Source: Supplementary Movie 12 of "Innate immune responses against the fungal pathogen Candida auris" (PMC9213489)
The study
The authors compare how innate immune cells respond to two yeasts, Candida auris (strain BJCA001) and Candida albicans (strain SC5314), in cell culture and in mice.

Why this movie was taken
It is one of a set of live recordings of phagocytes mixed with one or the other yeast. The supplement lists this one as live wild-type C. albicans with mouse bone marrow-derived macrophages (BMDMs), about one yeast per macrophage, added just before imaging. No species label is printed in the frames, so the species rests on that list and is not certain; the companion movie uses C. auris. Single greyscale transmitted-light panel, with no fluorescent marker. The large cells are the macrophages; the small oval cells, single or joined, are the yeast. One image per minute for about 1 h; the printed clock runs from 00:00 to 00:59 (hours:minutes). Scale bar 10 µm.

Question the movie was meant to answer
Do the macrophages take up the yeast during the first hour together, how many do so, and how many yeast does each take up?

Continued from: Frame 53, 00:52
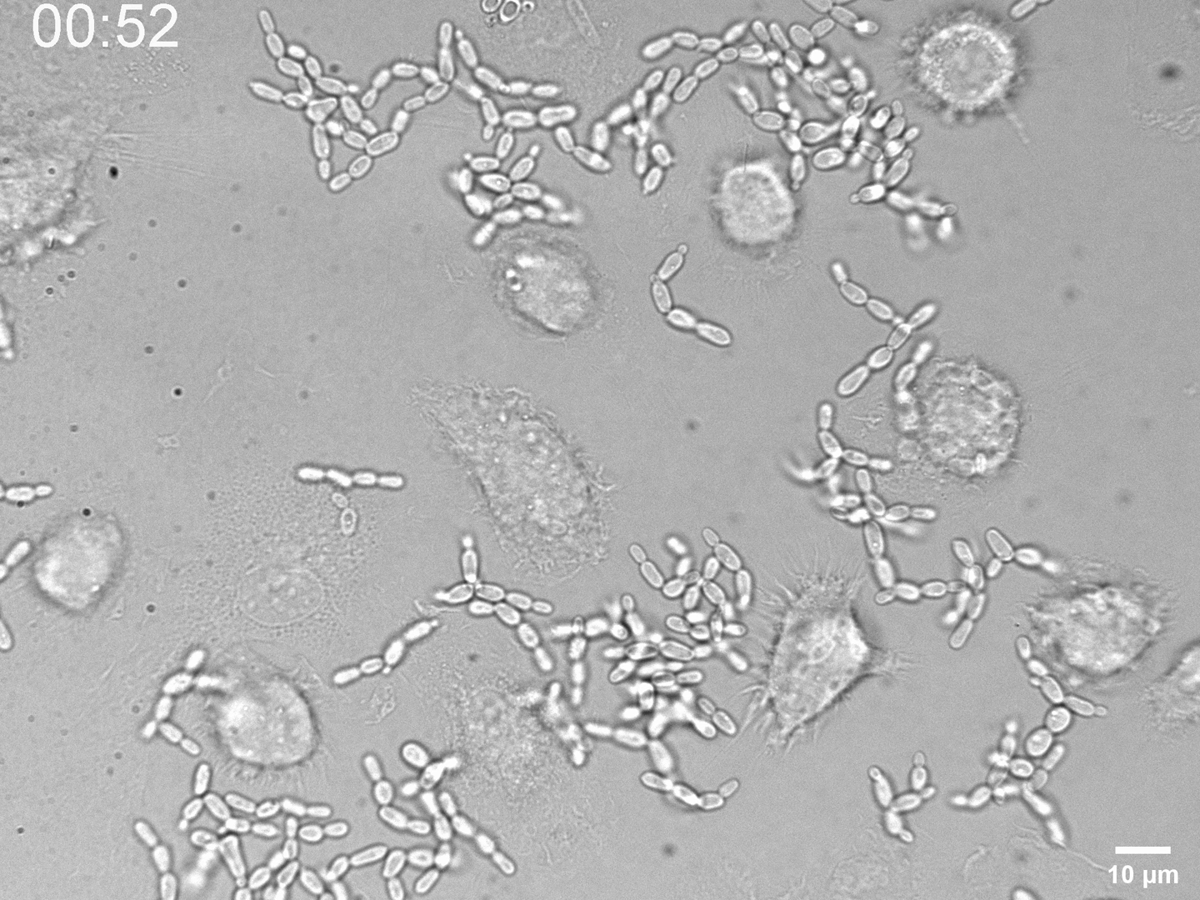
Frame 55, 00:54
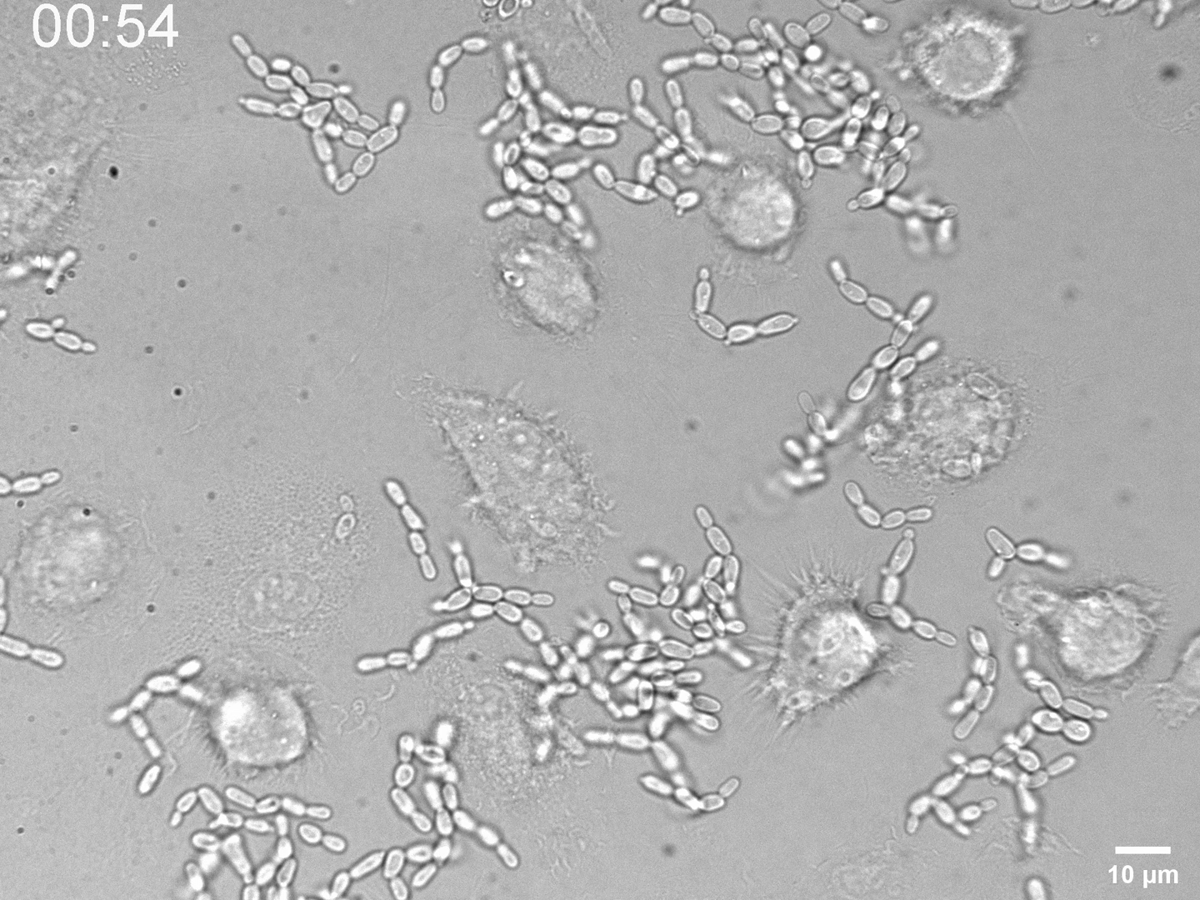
Two macrophages extend again, but new contacts still outnumber completed uptakes. The lower-right macrophage draws its edge into a point at 00:53 and by 00:54 pushes out a ruffled lobe, roughly 10 µm long with a narrowed base, probably by a burst of actin assembly. An oval outline shows in the lobe, perhaps cargo or a membrane fold, while the branched chain nearby remains outside.

The vesicle-rich macrophage respreads, making its upper oval and lower cargo clearer. Its lamella reaches over the lower part of the chain at its upper margin, leaving the outer cells distinct, as expected of partial wrapping. The cluster alongside separates into smaller groups, and a rounded ruffle is left where yeast had touched; capture of a fragment is possible but unproven.

The spiny macrophage shows clearer rimmed ovals, supporting retained cargo, though some could be vacuoles. A third chain now touches its margin without enclosure. The thin lower-left macrophage keeps its pair as the chain above swings away.

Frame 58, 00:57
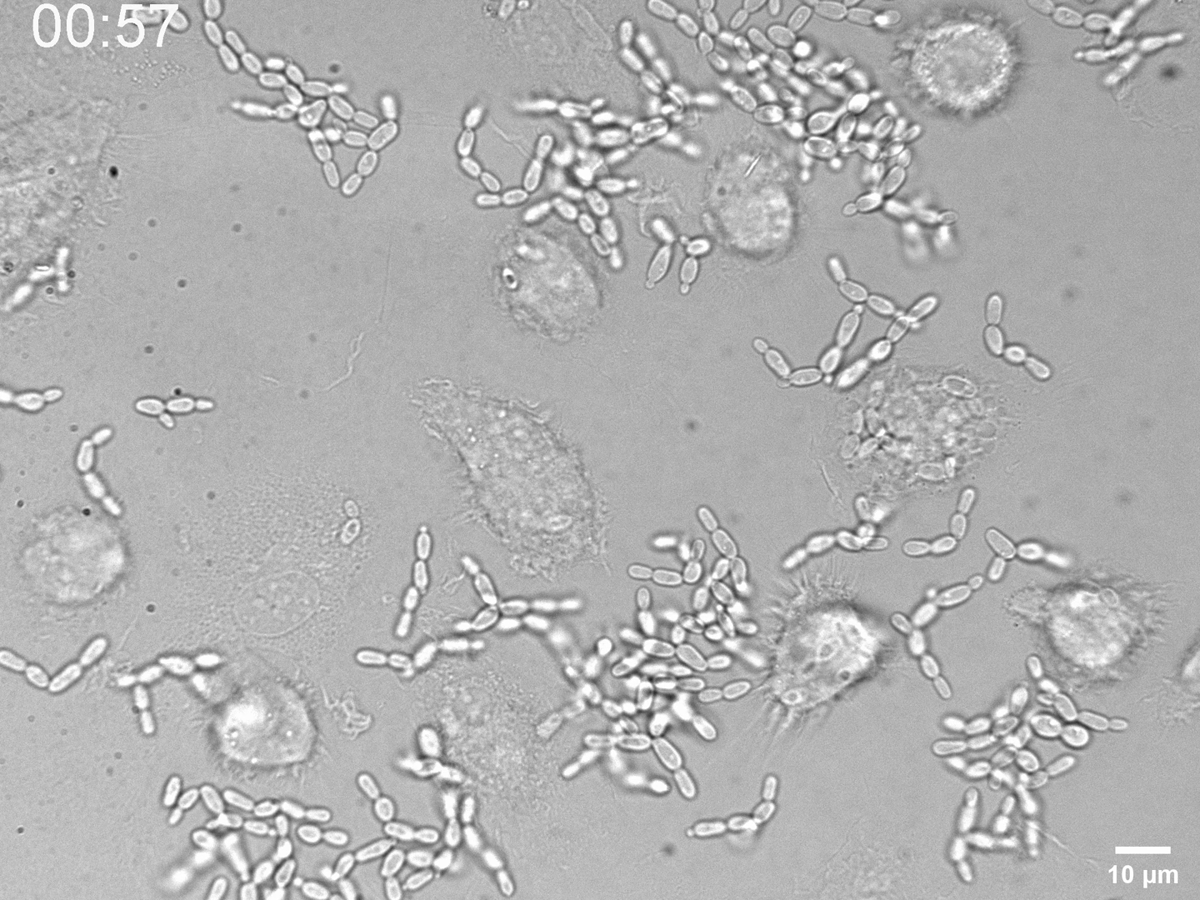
The vesicle-rich macrophage makes the most convincing new uptake in some time. At 00:55 part of the neighbouring cluster lies blurred against its side; by 00:56 a ruffled bulge has risen there, and by 00:57 it has flattened, showing a group of about three or four yeast-like ovals just inside the margin. This fits an actin-driven cup closing and then being drawn in, and would add to this cell's earlier cargo, which persists. The rest of the cluster stays outside, so membrane may have enclosed only one part; closure is unproven, and the ovals could lie above or below the cell.

The chain that had leaned on its upper margin gets away. Its lower cells are hidden at the cell edge at 00:55 and 00:56, but by 00:57 a separate four-cell chain lies clear of the cell, most simply the same chain released, so the partial wrapping I suggested at 00:54 did not hold. A different, longer chain still lies beside that margin.

The spiny macrophage keeps its ovals while the third chain separates. The lower-right macrophage shortens its lobe, probably by contraction, and the thin lower-left one keeps its pair. An oval low in the large central macrophage becomes clearer, again favouring retained cargo.

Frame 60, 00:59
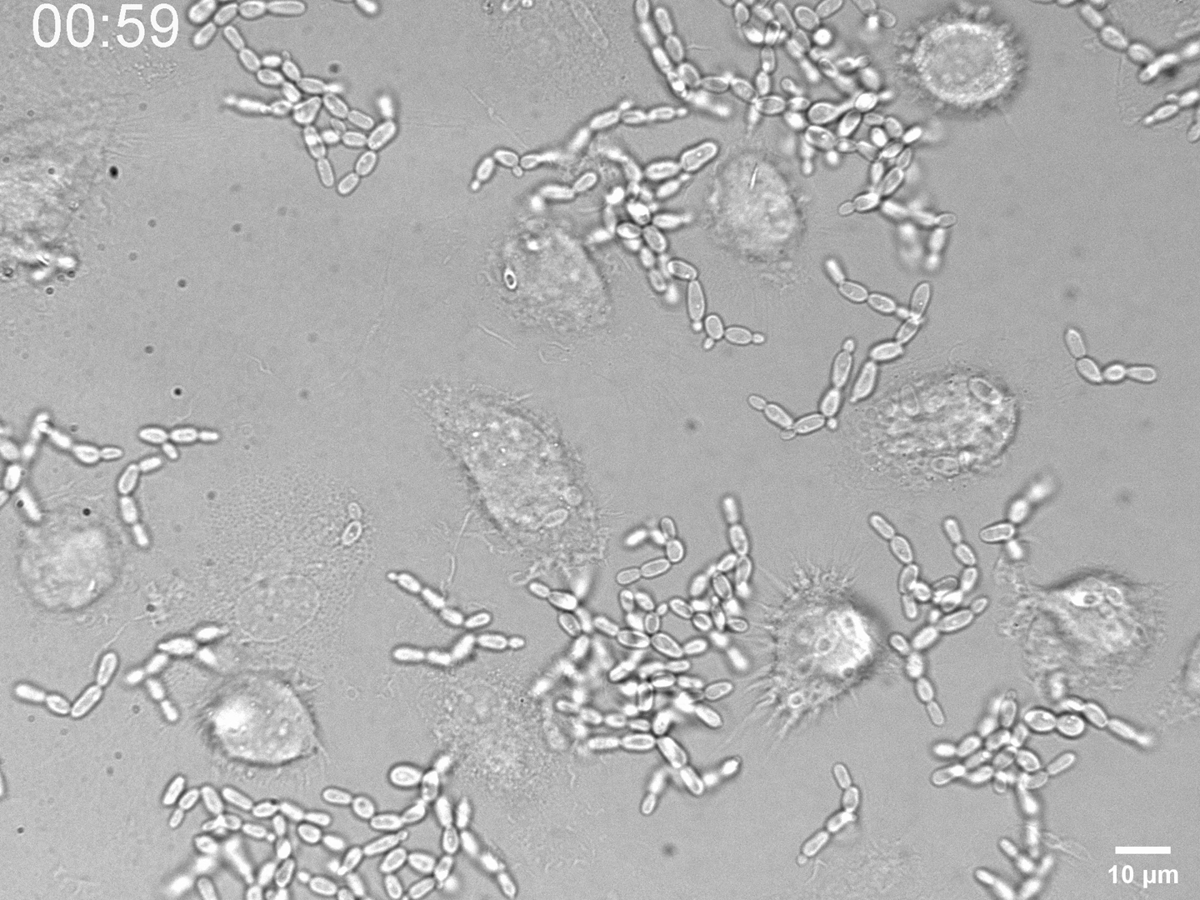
The vesicle-rich macrophage keeps part of its latest cargo in view as its body contracts. Of the ovals just inside its margin at 00:57, two are still clear at 00:58 beside a refractile spot; at 00:59 those are no longer distinct there, but one yeast-sized oval, not resolved a minute earlier, stands out in the nearby upper body. The fringe on the opposite side retracts to a smooth edge, probably by actomyosin contraction, and the older ovals persist. The group could be moving inward or turning in depth, and the ovals cannot be matched one to one.

The lower-right macrophage does the reverse, spreading quickly between 00:58 and 00:59, probably through renewed actin assembly. Yeast-like ovals show in its body, and its thin margins meet yeast above and below without clear enclosure. The large central macrophage keeps its lower oval as a ruffled edge touches a chain. At the far upper left, a macrophage's edge thickens at a branched chain, one arm of which is lost from view while other cells stay visible; shifting or defocus explains this as well as uptake.

The spiny macrophage and the thin lower-left one keep their cargo. After an hour, several macrophages probably hold yeast, from about two to several cells each, but the round upper-right one shows none and most yeast remain free.

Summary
Macrophages capture yeast by raising actin-driven ruffles and cups (mechanism inferred; no marker), then retain the cargo while crawling, rounding up and respreading. The first probable uptakes came within five minutes, in the vesicle-rich, large central, lower-right and upper-central macrophages, and by 00:17 the thin lower-left cell also held a pair. From 00:16 to 00:34 most contacts ended without capture as chains swung away; at 00:35 the lower-right cell spread a sheet over a chain. Retained ovals followed their host through shape changes, notably in the vesicle-rich cell at 00:22, which favours true internalisation. The spiny macrophage, apparently empty until then, wrapped a chain at 00:38–00:39, retracted the loaded extension by 00:42, and probably took at least part of a second chain at 00:49–00:52. The vesicle-rich cell may have enclosed part of a cluster at 00:56–00:57. Capture could also fail: the compact left cell released a chain at about 00:38. Meanwhile, free yeast went from mostly small joined groups to long chains and large branched clusters, so uptake did not clear the field.

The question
The movie answers this partly. Macrophages probably do take up yeast: about six of the dozen or so visible appear loaded, namely the vesicle-rich, upper-central, large central, thin lower-left, lower-right and spiny cells. Loads range from about two yeast to at least three, with chains possibly adding several. The round upper-right and compact left cells never clearly fed. The best evidence is 00:01–00:05, 00:20–00:22, 00:38–00:42 and 00:59. Closure cannot be proven in one unlabelled plane, cells enter or leave focus, and budding and drift keep changing the dose, so these are estimates. The yeast are probably C. auris rather than the listed C. albicans (see 2), so this may be the low-uptake case that the study describes; this movie alone cannot compare species.

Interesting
1. Free yeast bud on while swallowed ones hardly do. A bud on a free chain roughly grew from 3 to 5 µm between 00:23 and 00:35, with a new bud at the other end, whereas the thin lower-left macrophage's pair gained no third cell from 00:17 to 00:59, and the vesicle-rich cell's upper oval showed no bud from 00:03 on. Phagosomes may restrict budding; moderate confidence, because few yeast could be followed and free clusters may also grow by aggregation. Track labelled yeast inside and outside, with a cell-impermeant stain marking external ones.

2. The species listing is probably swapped. No clear germ tube forms here in an hour, but the companion BMDM movie listed as C. auris shows rounder yeast with germ tubes by about 00:10 and filaments inside macrophages; the two human macrophage movies show the same reversal. C. auris is reported to make no hyphae, and some isolates fail to release daughter cells and form aggregates (PMC4990711), which suits the chains here. I am fairly confident, though an unusual strain or condition is not excluded. Check the original files or genotype the cultures.

3. A thin, straight body about 5 µm long stays in the spread macrophage at upper centre-right (00:00, 00:35, 00:43, 00:59), and a similar short rod lies in the far upper-left macrophage. The first was there from the start in a cell without clear cargo, so yeast uptake need not explain it. It could be a crystal; mice form crystals of the proteins Ym1 and Ym2 (PMC10945506), with cholesterol, a fold or debris as alternatives; low confidence. Test with polarised light, Ym1 staining and yeast-free controls.

